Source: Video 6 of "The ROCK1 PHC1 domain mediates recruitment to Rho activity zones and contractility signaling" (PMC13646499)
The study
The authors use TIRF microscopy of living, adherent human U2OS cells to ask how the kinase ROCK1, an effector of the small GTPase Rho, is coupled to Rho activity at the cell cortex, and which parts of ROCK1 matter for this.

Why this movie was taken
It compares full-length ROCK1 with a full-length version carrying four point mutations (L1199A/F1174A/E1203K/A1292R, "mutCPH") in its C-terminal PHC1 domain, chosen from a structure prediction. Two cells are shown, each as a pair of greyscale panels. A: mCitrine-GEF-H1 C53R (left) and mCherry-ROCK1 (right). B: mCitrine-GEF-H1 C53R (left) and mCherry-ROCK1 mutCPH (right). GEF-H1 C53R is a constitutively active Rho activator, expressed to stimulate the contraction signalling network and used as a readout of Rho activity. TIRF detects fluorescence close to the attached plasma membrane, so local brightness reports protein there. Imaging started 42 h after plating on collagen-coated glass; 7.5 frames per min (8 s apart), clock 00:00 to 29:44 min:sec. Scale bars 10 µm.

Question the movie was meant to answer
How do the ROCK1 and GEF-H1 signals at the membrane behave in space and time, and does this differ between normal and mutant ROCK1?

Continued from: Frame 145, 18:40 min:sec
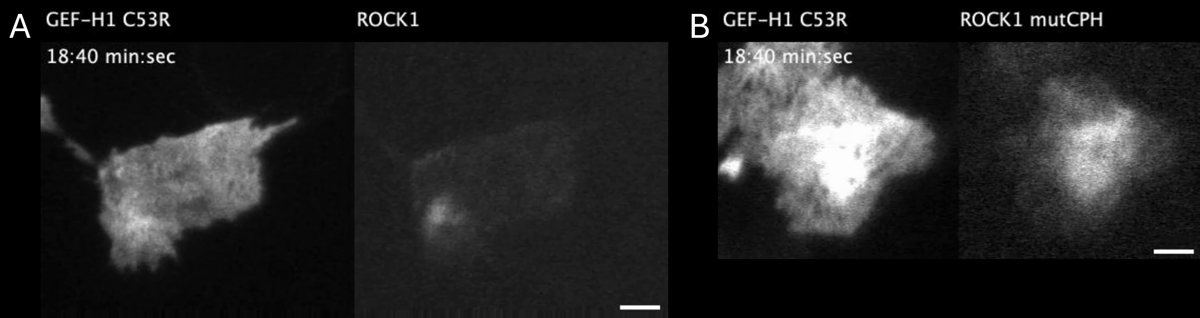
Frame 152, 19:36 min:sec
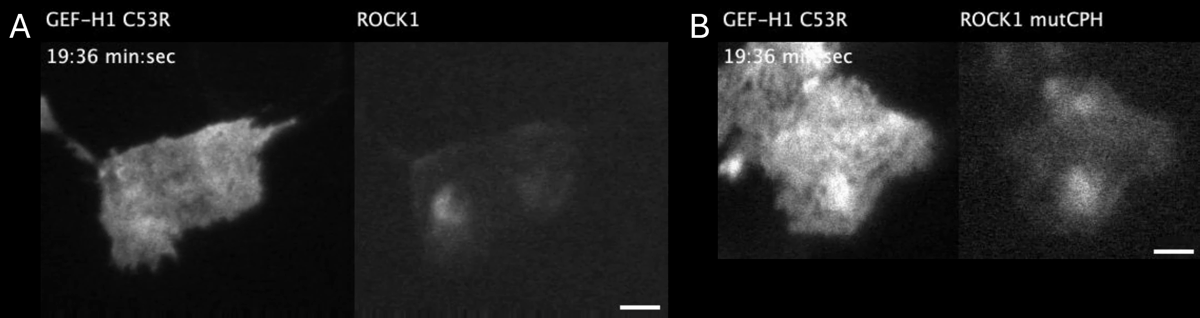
The fifth Rho wave in the mutant-expressing cell is switching off from the centre outward. mutCPH first reaches deeper into the lower lobe by 18:56 while small gaps open centrally. By 19:12 it has split into a lower-lobe patch and a weaker upper spot, which soon fades. At 19:36 the lobe patch is smaller but still matches the last GEF-H1 peak, and mutCPH persists at the upper margin. The igniting cortex held mutCPH for about 75 s this time, against 80–105 s in earlier waves, so delayed inhibition is reproducible in form but not tightly timed.

In the first cell, GEF-H1 enrichment fades from about 18:56, yet ROCK1 remains strong and its fork condenses into a compact focus with a dimmer tail, repeating its hold. Meanwhile, ROCK1 gathers faintly at the process-bearing end from about 19:12, about two minutes after leaving it, with at most a slight GEF-H1 rise. As at 14:56, this probably marks weak early Rho activity at a receptive site, which ROCK1 reveals more readily because its background is lower.

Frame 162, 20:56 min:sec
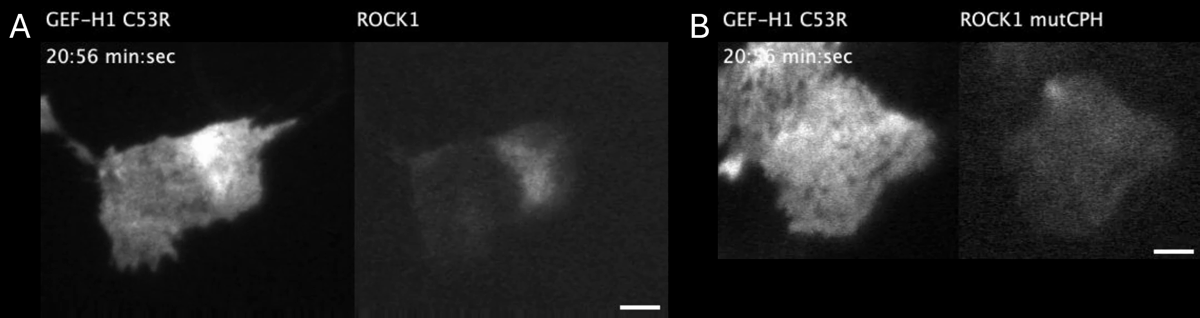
In the first cell, Rho activity switches ends, and the modest ROCK1 build-up seen at 19:12 proves to be the start of a full activation. ROCK1 holds at the opposite end until 20:00, falls sharply by 20:16 and is nearly gone by 20:56. At the process-bearing end, faint ROCK1 condenses by 20:16 into an inner focus over a slight GEF-H1 rise. GEF-H1 then surges after 20:32 in two places, this focus and the margin near the process base, which merge by 20:56. A slow start followed by a fast rise fits Rho self-amplification past a threshold. ROCK1 extends into a streaky band but stays strongest at the inner site, while GEF-H1 now peaks at the margin. The inner site is where GEF-H1 itself peaked 16 s earlier, so ROCK1's lag may explain the mismatch without a scaffold.

In the mutant-expressing cell, mutCPH leaves the lower lobe by about 20:00–20:16, ending the fifth wave. A spot lingers at the upper margin, beside a GEF-H1-rich spot, and weakens by 20:56.

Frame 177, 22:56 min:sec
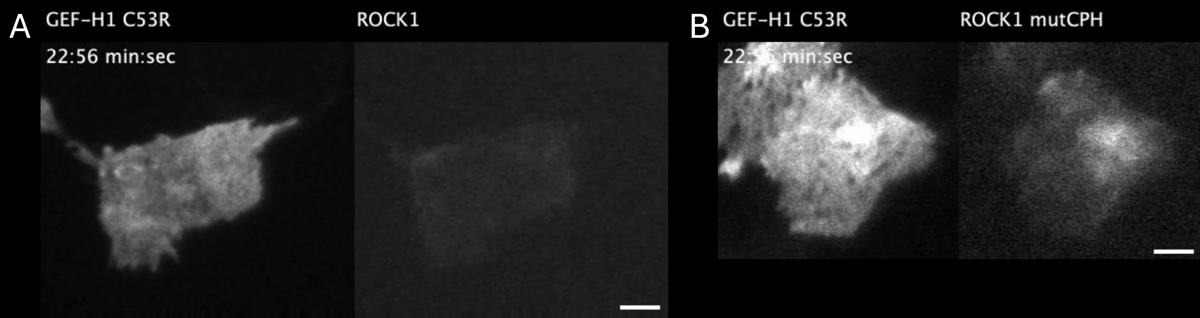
The process-bearing end of the first cell switches off with the usual delayed ROCK1 exit. GEF-H1 withdraws from the inner site first, shrinks to a spot at the margin by 21:36 and is nearly uniform across that end by 22:16. ROCK1 meanwhile fills a broad wedge, brightest around 21:20–21:36, then drops its lower arm from 21:52. Its last two small patches lie near the final GEF-H1 peak and are gone by 22:40. ROCK1 reaches half about 16 s after GEF-H1 at the inner site and about 21 s after it at the margin, so the order of release follows the order of GEF-H1 loss. A near-fixed delay at each place fits slow unbinding after local Rho shut-off, or Rho activity that outlasts GEF-H1; neither was measured here.

In the mutant-expressing cell, a sixth wave starts about four minutes after the fifth, roughly 5 µm nearer the pointed corner than before. mutCPH is faint at 21:52, forms a focus by 22:16 and shifts roughly 5 µm inward by 22:56, overlapping the intensifying GEF-H1 peak. That peak sits about 3 µm ahead of mutCPH, so the mutant may also lag a little.

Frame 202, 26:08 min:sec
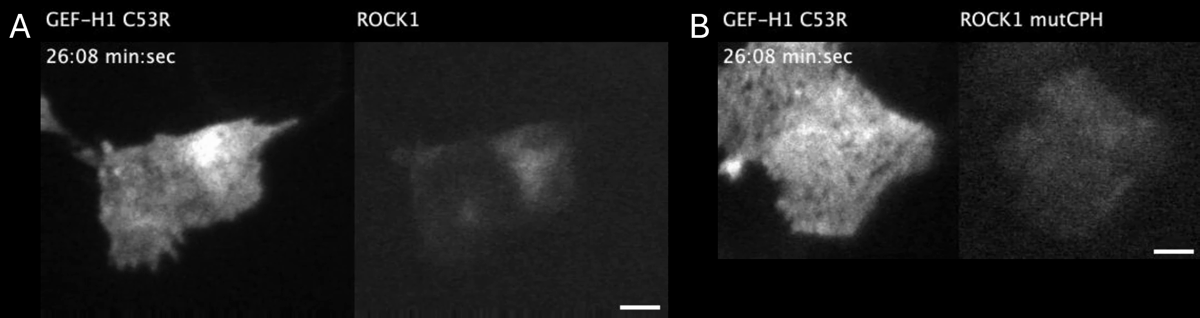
In the mutant-expressing cell, the sixth Rho wave completes its outward switch-off, while the first cell rests and then refires. mutCPH reaches into the lower lobe by 23:28 and has separated around a dimmer centre by 23:52. By 24:24 it is left mainly as a band into that lobe and a weak upper rim around a depleted centre, and all of it is gone by 25:04. In the lobe GEF-H1 falls to half only about one frame before mutCPH, so the mutant leaves almost with its activator. At 26:08 a faint mutCPH rise near the pointed corner may be a seventh onset. The marginal mutCPH stripe is weaker around 24:24–25:20 but still present, consistent with a lasting contact or fold.

In the first cell, ROCK1 stays absent until a faint patch appears at the process-bearing end by 25:36. By 26:08 GEF-H1 surges there and ROCK1 fills a wedge, while a weak ROCK1 focus appears toward the opposite end with little GEF-H1 enrichment, so one end's activation does not strictly exclude the other's.

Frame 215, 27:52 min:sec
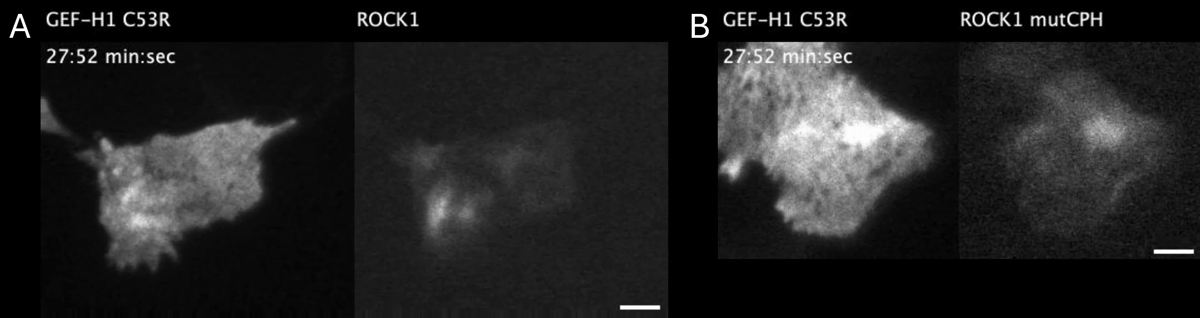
In the first cell, Rho activity switches ends with the two activations overlapping. GEF-H1 recedes from the process-bearing end after about 26:32 and is nearly uniform there by 27:20. ROCK1 stays strong until about 27:04, then drops within roughly 30 s, repeating its delayed exit. The weak ROCK1 focus at the opposite end proves to be an early activation: GEF-H1 strengthens there by 26:40, and ROCK1 grows into the familiar compact fork. By 27:52 GEF-H1 also has two unequal peaks, so the fork may partly reflect the local Rho pattern as well as a scaffold. A third ROCK1 patch meanwhile builds at the corner where a second, beaded process attaches, with only a slight GEF-H1 rise. With both ends active for about a minute, local recovery explains the timing better than strict competition for a shared pool.

In the mutant-expressing cell, the faint rise at 26:08 was not a true onset. The seventh wave begins at about 27:36, nearly six minutes after the sixth, and by 27:52 mutCPH forms a compact focus near the pointed corner over an intense GEF-H1 peak, with no obvious lag. Its recruitment therefore remains intact in this round.

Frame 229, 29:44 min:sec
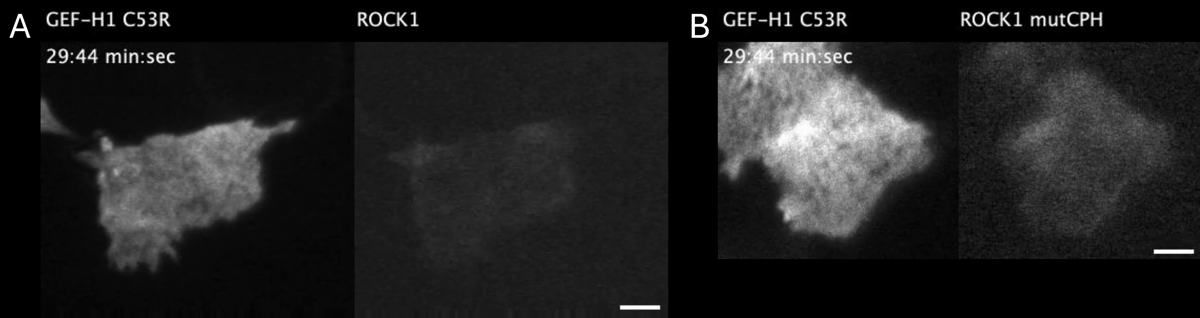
Both cells shut down Rho activity, though the mutant-expressing cell's seventh wave takes a different route. mutCPH intensifies near the pointed corner until about 28:32, then spreads into that corner rather than across the centre. Its inner part fades after 28:48, leaving a corner spot over the last GEF-H1 peak at 29:04. The spot follows GEF-H1 down about one frame later and is gone by 29:44. Wave direction thus varies, perhaps because the centre was still refractory. GEF-H1 is also raised on the opposite side of the cell from 29:28, with only a faint mutCPH streak, so a new activation there is uncertain.

In the first cell, GEF-H1 fades first and ROCK1's fork is lost by 29:04, repeating its delayed exit. The third ROCK1 patch, at the corner with the beaded process, peaks near 28:32 and fades by about 29:28.

Across the movie, mutCPH retains pulsatile recruitment that follows GEF-H1. It leaves within about 13 s of GEF-H1, whereas wild-type ROCK1 here takes 18–40 s. Wild-type ROCK1 in three other cells filmed for this study lags by only about 5 s, however, so the long hold may belong to this cell rather than to an intact PHC1.

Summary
The adherent cortex behaves as an excitable Rho network. GEF-H1 activates Rho, local activation probably amplifies itself, and delayed inhibition, perhaps through myosin, ends each round before the cortex recovers; earlier work measured fast Rho activation and much slower myosin recruitment in these cells (PMC7710677). Neither Rho-GTP nor myosin was imaged here.

In the wild-type cell, pulses recur in two zones. The process-bearing end is active at 00:00 and then about every five minutes (around 05:20, 11:04, 15:44, 20:56 and 26:08). The opposite end fires less often (from about 00:35, 08:16, 18:00 and 26:40), and a third, weaker ROCK1 patch forms late at another corner (28:32). ROCK1 loads into streaky bands or compact forks about 10–20 s behind GEF-H1 and leaves 18–40 s behind it.

In the mutCPH cell, seven waves begin about four to five minutes apart, nearly all within a few micrometres of one site near the pointed corner. Fronts move at about 0.2–0.3 µm per second by apparent new recruitment. Most waves cross the base and switch off centrally before disappearing from the margins, as at 19:36. The seventh stays near the corner. By 29:44 neither cell has a strong ROCK1 patch.

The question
The movie answers this partly. It clearly shows that both ROCK1 forms are recruited in recurrent pulses where GEF-H1 is enriched (05:20), and that both are lost again (29:44). The four mutations therefore do not abolish recruitment in this cell. The match is imperfect: wild-type ROCK1 peaks deeper than GEF-H1 at 11:04 and persists at 19:36 after much of the GEF-H1 enrichment has faded. mutCPH tracks GEF-H1 more tightly, entering and leaving within about 13 s.

That difference should not be credited to PHC1. In three other wild-type cells filmed for the study, ROCK1 lags GEF-H1 by only about 5 s, and its patches can be broad and smooth. The mutCPH rise of roughly four- to fivefold also lies within the wild-type range of about four- to elevenfold. In the study's companion cells, ROCK1 mutated in its Rho-binding domain responds less than half as strongly to GEF-H1, and the double mutant less still, as expected if the Rho-binding domain carries mutCPH here. With one cell per construct, unknown expression and near-saturated GEF-H1 display in the mutCPH cell, no affinity change can be measured.

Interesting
1. ROCK1's exit lags GEF-H1 loss in all ten wild-type pulses, at each place separately. Active Rho may outlast GEF-H1, or ROCK1 may unbind slowly or hold another contact. A Rho sensor in another cell of the study follows GEF-H1 within one frame, which argues mildly against lingering Rho. I am confident of the delay in this cell, not of its cause or generality. Imaging a Rho-GTP sensor with ROCK1, plus photobleaching recovery across both constructs and expression levels, would separate these.

2. ROCK1 returns to similar bands and forks, sometimes inside broader GEF-H1 zones. Its last focus at the process-bearing end falls within a few micrometres of the same place each round, but over the last GEF-H1 peak, so a repeated Rho pattern explains that as well as a scaffold does. Faint early patches (14:56, 19:12) probably mark weak Rho activity that ROCK1's low background reveals. Recurrence is clear; a scaffold is speculative. Actin and myosin co-imaging, with myosin inhibition, would test it.

3. The wild-type cell mainly pulses at two ends, whereas the mutant cell mostly sends waves from one site. Cell geometry, GEF-H1 level or altered ROCK1 feedback could explain this; I am unsure that the mutation matters. Replacing endogenous ROCK1 at matched expression, on micropatterns that fix cell shape, would test it in many cells.

